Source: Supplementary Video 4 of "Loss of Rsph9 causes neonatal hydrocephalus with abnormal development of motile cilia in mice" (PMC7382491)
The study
The authors made Rsph9 knockout mice with CRISPR-Cas9 and examined their brain development, cerebrospinal fluid flow and the motile cilia of ependymal cells, which line the brain ventricles. RSPH9 is a protein of the radial spoke head in the ciliary axoneme.

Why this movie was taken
It is one of four high-speed recordings of ependymal cilia bundles, wild-type and Rsph9-/-, in side view and top view. By file number and caption this one is the Rsph9-/- mouse at postnatal day 7, listed as a top view. The frames show a tissue edge against clear fluid, which could also fit a side view, so the view, and with it the match to the listed movie and genotype, is not fully certain. The sample is a live 200 µm brain slice including the ventromedial wall of the lateral ventricle, 40× objective, greyscale, no fluorescent marker. Single panel. Captured at 380 frames per second (about 2.6 ms per frame), played back at 18; no clock is printed. Drift was corrected by image registration. Scale bar 5 µm.

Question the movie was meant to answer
How do the cilia bundles move, and in what pattern, in this animal?

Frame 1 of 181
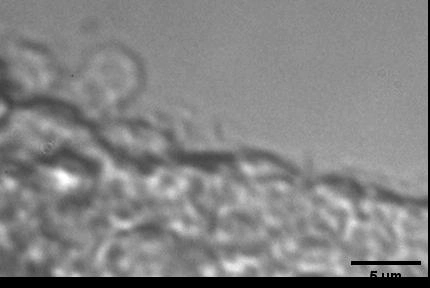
The ependymal cells of the lateral ventricle line the slice's edge, with their apical surfaces facing the fluid that stands in for cerebrospinal fluid. A mature ependymal cell carries a bundle of motile cilia, each built on a 9+2 axoneme. Dynein arms slide neighbouring doublet microtubules, and radial spokes relay signals from the central pair so that dyneins fire in an order that gives a planar, back-and-forth stroke. Aligned strokes push fluid along the wall. RSPH9 sits in the spoke head. In mice lacking another spoke-head protein, RSPH4A, ependymal cilia move irregularly, with rotation and wavy motion, where wild-type cilia beat in a plane [PMC7147805]. The recording asks which pattern these bundles follow, probably without RSPH9. Ciliogenesis is complete throughout the mouse ventricles only by about postnatal day 21, although the medial wall matures early [PMC5718522], so sparse bundles at day 7 would not by themselves indicate a defect.

Here the apical border is a continuous refractile line over granular cytoplasm, and faint projections, about 1–2 µm of each in view, rise from it in a few places: probably cilia, partly out of focus or tilted from the focal plane. The rounded body of about 4 µm at the surface is probably a membrane bleb from slicing, or a loose cell. Seen in profile, the border suits a side view. One frame cannot show whether the cilia beat.

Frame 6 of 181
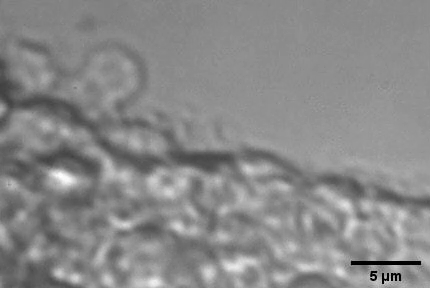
Cilia are already moving over this tissue. In the notch between two bulging apical surfaces, a faint projection stands up at the start, is lost within about 5 ms and has not returned by the end of this 13 ms interval. It has probably swung down against the border or out of the focal plane, although its exact moment of loss is uncertain because the file's compression redraws fine detail about 5 ms in. The projections further up the border, nearer the rounded body, keep almost the same place and tilt.

Inside the border, below the notch, a field several micrometres wide turns from diagonal streaks into curved bands within these few milliseconds, while the tissue between it and the rounded body's side holds still. Organelles rarely rearrange that fast, so this is probably a ciliary bundle seen partly face-on, lying over the tissue. The tissue under the rounded body and in the dark-rimmed hollow beside it flickers too. That weakens my earlier lean toward a pure side view. Planar beating and rotation both remain possible.

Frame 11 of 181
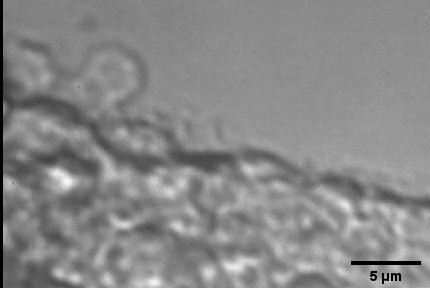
Ciliary motion spreads across the tissue on the side of the rounded body as well. Beneath the border, a bright spot in a dark-rimmed hollow changes from a compact oval into a streaked, forked shape within about 8 ms, with a second bright lobe appearing behind the first. The rim and neighbouring static cytoplasm hold still, so drift cannot explain this. The spot may be a tuft of cilia bending together, or a refractile body inside the tissue lit unevenly as cilia sweep over it. Texture in the bulge under the rounded body and in tissue deeper than the hollow changes in the same interval, so several bundles are probably active there, which strengthens the case for a partly top-down view.

The patch below the notch also keeps changing, its curved bands giving way to diagonal streaks, as a bundle passing through part of its beat would do. The projections near the rounded body still make no stroke after about 26 ms, so they look more like stiff cilia or microvilli. No moving bundle has yet traced a path that separates a planar stroke from rotation.

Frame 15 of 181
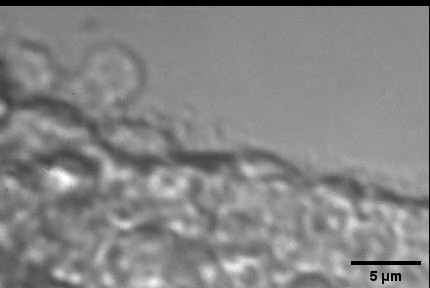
The cilia in the patch below the notch keep bending. Over about 10 ms their diagonal streaks break into blurred spots, and a rounded, curved outline then appears at frame 15. The outline appears just as the file's compression redraws fine detail, so its sudden arrival does not time a beat, and no beat rate can be read from it yet. The ring-like outline is not itself evidence of rotation, because no single cilium can be followed around it.

The spot in the dark-rimmed hollow also changes shape: its fork fills in and its bright streak broadens and rounds again. Beside it, the bright band beneath the border spreads at its lower end into a hook within about 8 ms, probably because cilia bend there or because their movement changes how light is refracted. The projections near the rounded body remain upright after about 37 ms, so stiff cilia or microvilli look likelier than a slow phase of a beat.

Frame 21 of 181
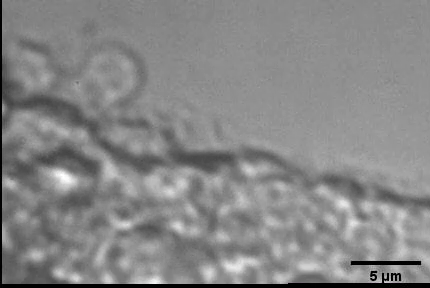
A cilium, or a tight tuft, sweeps along the border in the notch. A faint upright line there moves toward the rounded body by more than 1 µm between about 5 and 13 ms into the interval, leaning over as it goes. This is the first stroke in the recording that can be followed in profile, and it fits dynein-driven bending of a cilium rooted in the notch. The one lost at the start had therefore probably not stopped. Seen from the side, such a sweep could belong to a planar stroke or to one edge of a rotating path.

Below the notch, the rounded arrangement of frame 15 breaks up: its outer curved band fades and its dark centre dissolves, leaving scattered small spots, as expected if cilia lying over the tissue keep bending. In the neighbouring tissue just under the border, a long bright band breaks into shorter spots, probably because overlying cilia refract light differently as they move.

The projections near the rounded body stay upright after about 53 ms, supporting stiff cilia or microvilli.

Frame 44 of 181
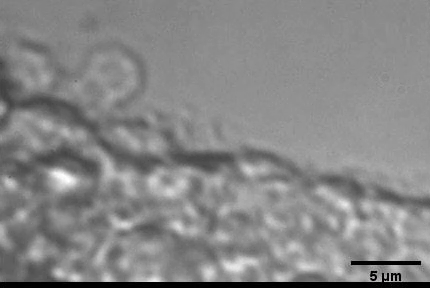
The cilium in the notch completes one sweep and begins another about 50 ms after the first. It leans farther toward the rounded body and lies down against the bulging border within about 10 ms. An upright line then stands in the notch again near 40 ms and sweeps the same way, covering about 2.4 µm in 16 ms. The return between the two sweeps is not clearly in focus, so the cilium probably passes back at another depth or against the border.

The bright spot in the dark-rimmed hollow forks again near 20–26 ms, roughly 50 ms after its first fork, and otherwise passes through an oval and a streak without leaving its place. Two sites thus repeat at about 20 beats per second. Below the notch, scattered spots give way to long, curved diagonal bands, break up, and end as a bright oblique streak, so cilia stay active there without a clear rhythm.

The border projections near the rounded body remain upright after about 113 ms. The sweep shows a to-and-fro path in profile, which does not yet separate planar strokes from rotation.

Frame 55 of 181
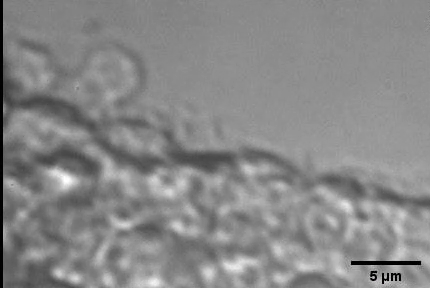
The cilia below the notch bend on, and the notch cilium comes round again. Over about 29 ms the bright oblique streak of the patch breaks into spots and reforms as nested curved outlines around a bright core. By the end, a faint projection stands in the notch where the last sweep passed about 42 ms earlier, so it is probably the same cilium or tuft on its next beat, with a spacing compatible with about 20 beats per second.

The spot in the dark-rimmed hollow opens into a hook or weak fork near 20–26 ms and then widens into a wedge. This form follows the previous fork by roughly 60 ms, a little longer than the interval before it, so the rhythm there is real but not exact. The projections near the rounded body remain largely upright. The rounded outline alone cannot separate rotation from a planar stroke seen obliquely.

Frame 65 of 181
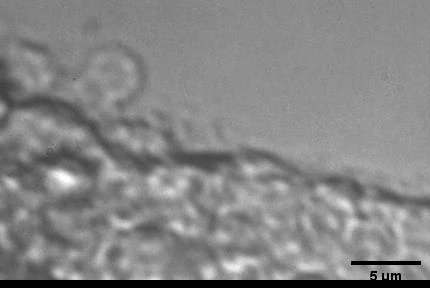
The cilia below the notch leave their rounded arrangement and bend on through another phase. The nested outlines and bright core fade within about 8 ms, scattered spots and short streaks replace them, and by 26 ms the bundle shows roughly parallel oblique streaks beside a brighter oblique band. A similar bright streak ended the interval at frame 44, about 55 ms earlier, so this modestly supports a beat of roughly 50–60 ms (17–20 per second). The match is loose, and opposite strokes may look alike.

The notch projection leans slightly toward the rounded body and fades, and a darker upright line stands in the notch from about 21 ms. That is too soon for one full beat, so it may be the returning stroke or a second cilium. The bright spot in the dark-rimmed hollow contracts from a wedge to an oval in place, probably because overlying cilia change the refraction.

The projections near the rounded body vary slightly in contrast and tilt but make no clear stroke. Alternating rounded and streaked forms do not yet separate rotation from planar beating seen obliquely.

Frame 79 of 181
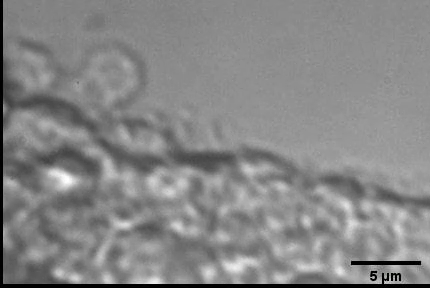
The cilia over the dark-rimmed hollow complete another beat. The bright spot forks at 13–18 ms, stretches into a bent streak, then shortens to a wedge. This fork comes about 50 ms after the hook of the previous interval, and the forks since frame 10 average about 54 ms, so dynein-driven bending there recurs at 18–19 beats per second.

The cilia below the notch form a ring about 3 µm across by 13–18 ms, about 42 ms after the rounded form at frame 55, then open into curved diagonal bands and break into scattered spots by 32–37 ms. The repeat is compatible with a similar rate, but rounded forms have not come at even intervals. The upright line in the notch fades as the ring forms.

The rounded body itself rocks by about 0.1 µm, roughly 20 times a second, while the tissue beside it holds still; beating cilia beneath it, or the flow they drive, probably shake it. The projections near it stay upright after 205 ms, about four beats. The ring shows no orbiting cilium, so rotation remains unproven.

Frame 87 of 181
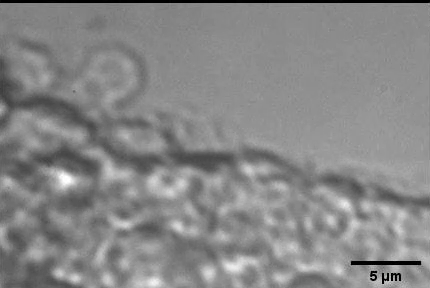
The cilia below the notch keep bending through another phase. Over about 21 ms their scattered spots gather into curved fragments, and a small ring around a dark centre stands there at frame 87. The ring sharpens in a single frame as the file's compression redraws fine detail, so the 40–45 ms since the previous ring is only a rough beat interval.

A faint projection appears in the notch within about 8 ms and stands upright until nearly the end. Rounded forms have accompanied a notch projection before, so the two are probably cilia of one bundle, or neighbours beating in step.

The wedge in the dark-rimmed hollow contracts while the neighbouring curved band forks, a pairing last seen at frame 65, about 55–58 ms earlier. Over the recording so far the spot repeats at about 18–19 beats per second, slightly slower than the cilia near the notch. The projections near the rounded body still make no clear stroke, and the ring still shows no traceable orbit.

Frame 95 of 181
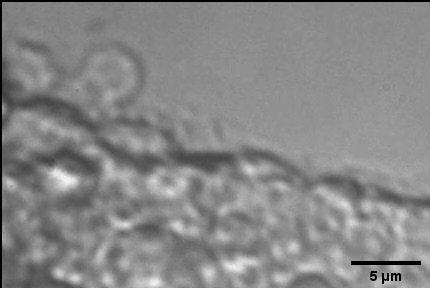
The cilia over the dark-rimmed hollow go through another beat in the same order as before: the spot forks at about 8 ms, bends into a streak, then fills to a wedge. This fork comes about 50 ms after the last, supporting 18–19 beats per second there. It trails the ring below the notch by several milliseconds, whereas last time the two roughly coincided, as expected of two groups of cilia beating at slightly different rates rather than locked in phase.

Below the notch, the ring opens into curved diagonal bands by about 10–13 ms and fades into scattered spots by 18–21 ms, while the notch projection fades. The same order followed the previous ring. A fixed order would suggest that the bends follow different paths out and back, but compression softens detail between redraws, so this is weak evidence and does not decide between rotation and a planar stroke with distinct phases.

The projections near the rounded body stay upright after about 247 ms.

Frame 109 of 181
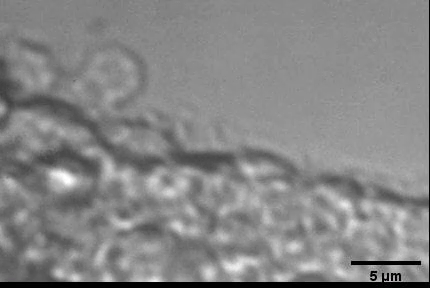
More than one cilium is visible in the notch. Around 18–29 ms, two or more faint lines rise there at different angles and cross, and then separate, so the notch holds several cilia that are not at the same point of their stroke. Which of them moves which way cannot be followed through the crossing.

The cilia overlying the dark-rimmed hollow probably keep beating, since the bright spot there cycles again while its rim holds still. The spot stays a wedge for about 13 ms, contracts to a compact oval near 24 ms as the neighbouring curved band widens into a fork, then lengthens obliquely before rounding again. The spot itself has not forked in this interval.

Below the notch, scattered spots give way to oblique curved bands by the end, roughly 45 ms after similar bands in the previous cycle. I cannot make out a ring, so this only loosely supports another beat. The projections near the rounded body vary in contrast but make no clear stroke after about 284 ms. No path yet separates rotation from planar beating.

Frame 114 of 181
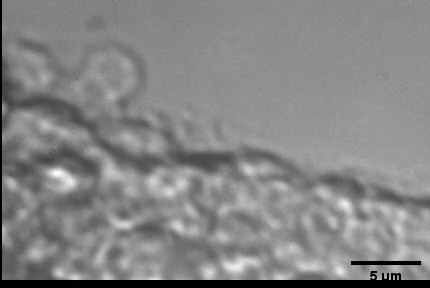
The cilia over the dark-rimmed hollow have probably begun another beat. The bright spot keeps its oval form for about 3 ms, opens into a hook by 5–8 ms, then settles into a bent streak, while the lower end of the neighbouring curved band spreads. The hook comes about 55 ms after the last fork, close to the average so far, supporting dynein-driven bending at 18–19 beats per second. Its opening looks abrupt partly because compression redraws fine detail at that frame, so its exact speed cannot be read.

Below the notch, the oblique curved bands round into a faint ring-like outline over about 10 ms, longer after the last ring than a single beat and shorter than two. Cilia there keep bending, but rounded forms do not mark a steady beat. The projections near the rounded body stay upright after about 297 ms, and no traceable orbit distinguishes rotation from planar beating.

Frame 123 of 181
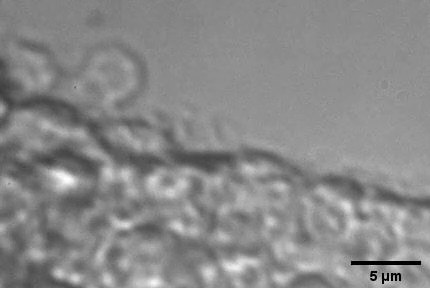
The cilia in the notch sweep toward the rounded body again. A faint line crosses the notch by about 3 µm in roughly 16 ms, ending low against the border near 18 ms. It moves in the same direction as the earlier sweeps, so this direction of the stroke repeatedly comes into focus.

The cilia over the dark-rimmed hollow probably go through most of another beat. The bright spot's bend fills in by about 8 ms, it stays a wedge to about 18 ms, then narrows to a compact oblique oval. The neighbouring curved band first draws together at its lower end, then splits into two lobes over the last 5–8 ms.

Below the notch, the ring-like outline opens into diagonal bands, and clearer nested outlines stand there at the end, about 24 ms after the last. They appear as compression redraws fine detail, so they do not time a beat; they may be the opposite stroke or an irregular rhythm. The projections near the rounded body remain upright after about 321 ms. Rotation and planar beating remain unseparated.

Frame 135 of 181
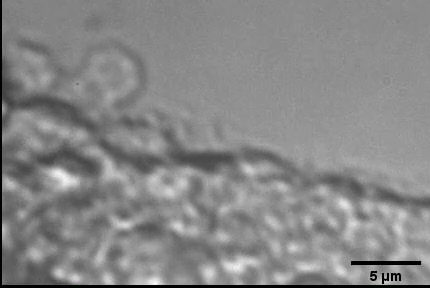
A cilium in the notch sweeps back. Having reached the side of the rounded body, a faint upright line moves steadily away from it, covering about 2.6 µm between 11 and 32 ms into the interval. This is the first clear stroke in the reverse direction, so cilia here move to and fro along the border in profile. A planar beat would do this, and so would a rotating cilium seen from its side, because the profile does not show sideways swing.

The cilia over the dark-rimmed hollow probably complete another beat. The bright spot stays a compact oblique oval or wedge for about 21 ms, forks by 26 ms and becomes a bent streak by 32 ms. The last four forks or hooks are about 50–58 ms apart, near 18–19 beats per second.

Below the notch, the nested rounded outlines open into diagonal bands by about 10 ms and end as scattered spots, the order seen in earlier cycles. The projections near the rounded body stay upright after about 353 ms.

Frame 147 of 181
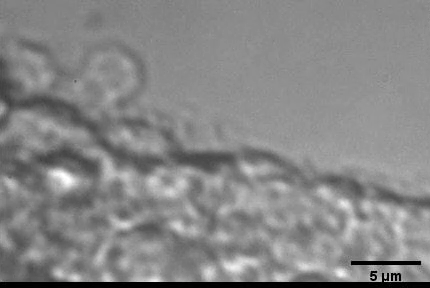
The notch cilium ends its sweep away from the rounded body. The faint line moves a little farther in the first 5 ms, making about 3 µm in all, then drops from focus. Near 26–29 ms a faint line again leans toward the rounded body, but the passage between is not visible, so I cannot say whether the cilium returned at another depth.

The cilia over the dark-rimmed hollow probably pass through the middle of another beat. The bright spot's bent streak fills into a wedge within about 5–10 ms, changes little for the next 15–20 ms, then shortens to a compact oblique oval as the lower end of the neighbouring curved band divides. Just deeper than the hollow, a faint oblique band fades after about 10 ms and a line of opposite slope stands there by 26 ms. These may be cilia, but I cannot link the two positions as one.

Below the notch, the scattered spots merge into low-contrast oblique bands without a clear ring. The projections near the rounded body stay upright after about 384 ms, and rotation remains unseparated from planar beating.

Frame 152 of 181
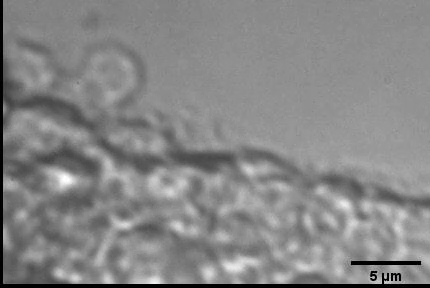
A cilium in the notch swings away from the rounded body, moving about 1.8 µm in 8–11 ms and reaching the far side of the notch by the end. This is the second clear stroke in that direction, about 50 ms after the previous one, so the to-and-fro movement there keeps to about 20 beats per second.

The cilia over the dark-rimmed hollow probably approach their next fork. The bright spot keeps a compact oblique form for about 8 ms, draws out into a wedge, and by 13 ms begins to split at its end farther from the notch, about 50 ms after the last fork. Just deeper, the faint texture resolves into separate spots rather than a line sweeping across, so a swinging cilium there gains no support.

Below the notch, low-contrast bands sharpen within 5–8 ms into curved oblique ones, without closing into a clear ring. The projections near the rounded body stay upright after about 397 ms. Movement in profile still does not separate rotation from planar beating.

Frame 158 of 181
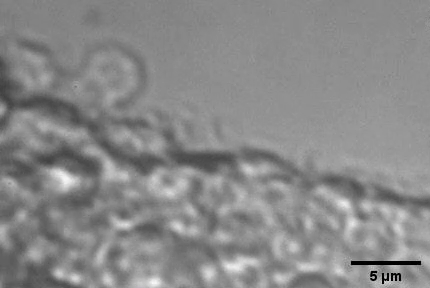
The notch cilium reverses. After pausing on the side away from the rounded body, it sweeps back toward it, moving about 1.6 µm in 13–16 ms as a dark, upright line that stands out most at the end. An outward swing and its return now follow each other within about 30 ms, the clearest to-and-fro movement so far. The line is sharper on the way toward the rounded body than on the way out, so the two strokes probably run at different depths, as a recovery stroke bent to one side or a rotating path would.

The cilia over the dark-rimmed hollow probably pass through their fork. The spot's split opens within about 5 ms into a forked, bent streak, about 50 ms after the last fork, then fills toward a wedge by 16 ms. The lower end of the neighbouring curved band loses its loop by about 8 ms, then spreads into a short foot toward the notch, while the hollow's rim holds still.

Below the notch, curved bands briefly round up, then open into diagonal bands by about 8 ms and lose contrast. The projections near the rounded body stay upright after about 413 ms.

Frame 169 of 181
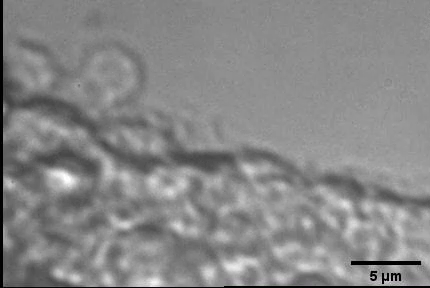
The notch cilium finishes its sweep toward the rounded body. It leans over by a further 1.9 µm in about 8 ms and by 11 ms lies as an oblique line against the bulging border, then fades. The whole sweep from its turning point takes about 24 ms and covers some 3.5 µm, roughly half of a 50 ms beat.

The bright spot over the dark-rimmed hollow stays a wedge for about 18 ms, varying only slightly, then shortens into a compact oblique oval by 29 ms. The neighbouring curved band loses its short foot within about 5 ms and remains a smooth, undivided arc. The spot has not forked again, as expected if forks recur every 50 ms or so. The band's fork, which accompanied several earlier contractions, is absent; the band repeats slightly faster than the spot, about 21 against 18–19 times a second, so the two drift apart.

Below the notch, faint oblique bands dissolve into scattered spots by the end, so cilia probably keep bending. The projections near the rounded body remain upright after about 442 ms. Rotation and planar beating remain unseparated.

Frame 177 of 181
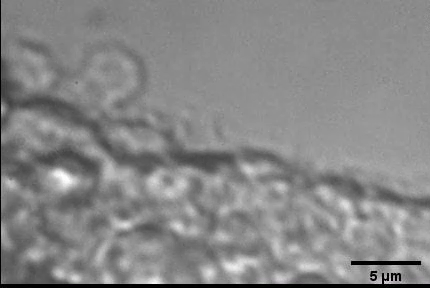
The cilia over the dark-rimmed hollow complete another beat on the expected schedule. The bright spot lengthens within about 3 ms, forks by 8 ms, bends into a hook by 10 ms and fills back into a wedge by 18–21 ms. This fork comes about 50 ms after the last, and eight intervals since frame 10 average near 54 ms, so dynein-driven bending at 18–19 beats per second is well supported here. As the hook forms, a dark curved outline appears just deeper than the hollow and persists, so moving cilia above both places are plausible.

The notch cilia sweep toward the rounded body once more: upright lines stand there early in the interval and lean over that way by the end, about 45–50 ms after the previous sweep.

Below the notch, scattered spots gather into a rounded outline by about 10 ms, suggesting continued beating. The projections near the rounded body stay upright after about 463 ms. The notch stroke can be followed only in profile, so rotation and planar beating remain unseparated.

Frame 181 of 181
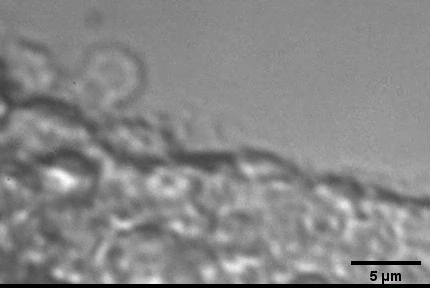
The cilia over the dark-rimmed hollow probably move between two forks as the recording ends. The bright spot stays a wedge and only lengthens slightly along its oblique axis over about 10 ms, as after earlier forks. The dark curved outline just deeper than the hollow breaks into patches, so it was transient, as moving cilia there would be. In the notch, the leaning line fades against the border.

Below the notch, the rounded outline opens into short oblique streaks and spots, so bending probably continues there too. The projections near the rounded body remain upright after about 474 ms. The clearest of them has swayed by no more than about 0.2 µm throughout, in step with the rocking of the rounded body, which favours stiff cilia or microvilli shaken by their neighbours.

Overall, the movie supports repeated ciliary beating at 18–21 beats per second over several micrometres of tissue, with a to-and-fro sweep seen in profile in the notch. It does not show whether that sweep is one view of a rotating path or a planar stroke, so it cannot by itself reveal the effect of losing RSPH9.

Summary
Ependymal cells move cerebrospinal fluid with bundles of motile cilia, whose dyneins slide microtubule doublets in an order that radial spokes help set. In this 474 ms recording the tissue border stays in place while cilia beat over two broad fields, one below the notch (about 12 by 9 µm) and one around the dark-rimmed hollow and under the rounded body.

In the notch, cilia stand in profile and sweep to and fro along the border by about 2–3.5 µm, roughly every 50 ms. At the hollow, a bright spot forks every 54 ms or so from the start, 18–19 times per second, probably because cilia sweeping past change the refraction. The curved band beside it repeats about 21 times per second. Below the notch, the cilia nearest the notch repeat about 20 times per second; farther away the rhythm is slower and less regular. Rounded outlines there do not time the beat, because several appear exactly when the file's compression redraws fine detail, every 12 frames or so.

The short projections near the rounded body stay upright throughout. No steady decline or acceleration is evident.

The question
The movie answers the question partly. It shows rapid, repeated beating and a to-and-fro stroke in profile. Frames 17–26, 36–42, 115–121, 152–162 and 170–177 show cilia in the notch sweeping toward the rounded body; frames 127–137 and 148–152 show them sweeping away. Forks near frames 10, 30, 53, 72, 91, 112, 134, 154 and 172 give the beat at the hollow.

The authors' legend describes the listed movie, from the Rsph9-/- mouse in top view, as disorderly rotation. Most motion here lies over the tissue, as in a top view, and its texture repeats less faithfully from beat to beat than in their wild-type top-view movie (typical correlation one beat later about 0.2 against 0.4), which agrees with disorder. The fields, magnification and focus differ, so this is only suggestive. No cilium can be followed around a circle, and a rotating cilium seen from the side would also sweep to and fro. The movie alone therefore does not establish rotation or any effect of losing RSPH9.

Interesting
First, neighbouring groups beat at different rates and do not all keep step. The hollow drifts against the cilia nearest the notch, whereas those cilia keep step with the ones in the notch. Weak hydrodynamic coupling between separated bundles could explain this: in isolated Volvox cells, flagella lock when close and drift when far apart [PMC4113993]. Confidence is moderate, because only about nine beats are recorded. Longer recordings in both genotypes and at later ages would test it.

Second, the projections near the rounded body do not beat, but the clearest sways by no more than 0.2 µm in step with the rounded body, which itself rocks by about 0.1 µm near 20 times a second. They are probably stiff cilia or microvilli shaken by nearby cilia or flow. I am fairly sure they make no stroke, but unsure what they are. Live imaging followed by acetylated tubulin staining or electron microscopy of the same cells would tell.

Third, the notch cilia come into focus on most sweeps toward the rounded body but clearly on only two sweeps away. The return may run at a different depth, as a rotating path or a sideways recovery stroke would. Confidence is low, because several cilia overlap there. Imaging at two focal planes, or tracking labelled single cilia together with beads in the fluid, would test this.

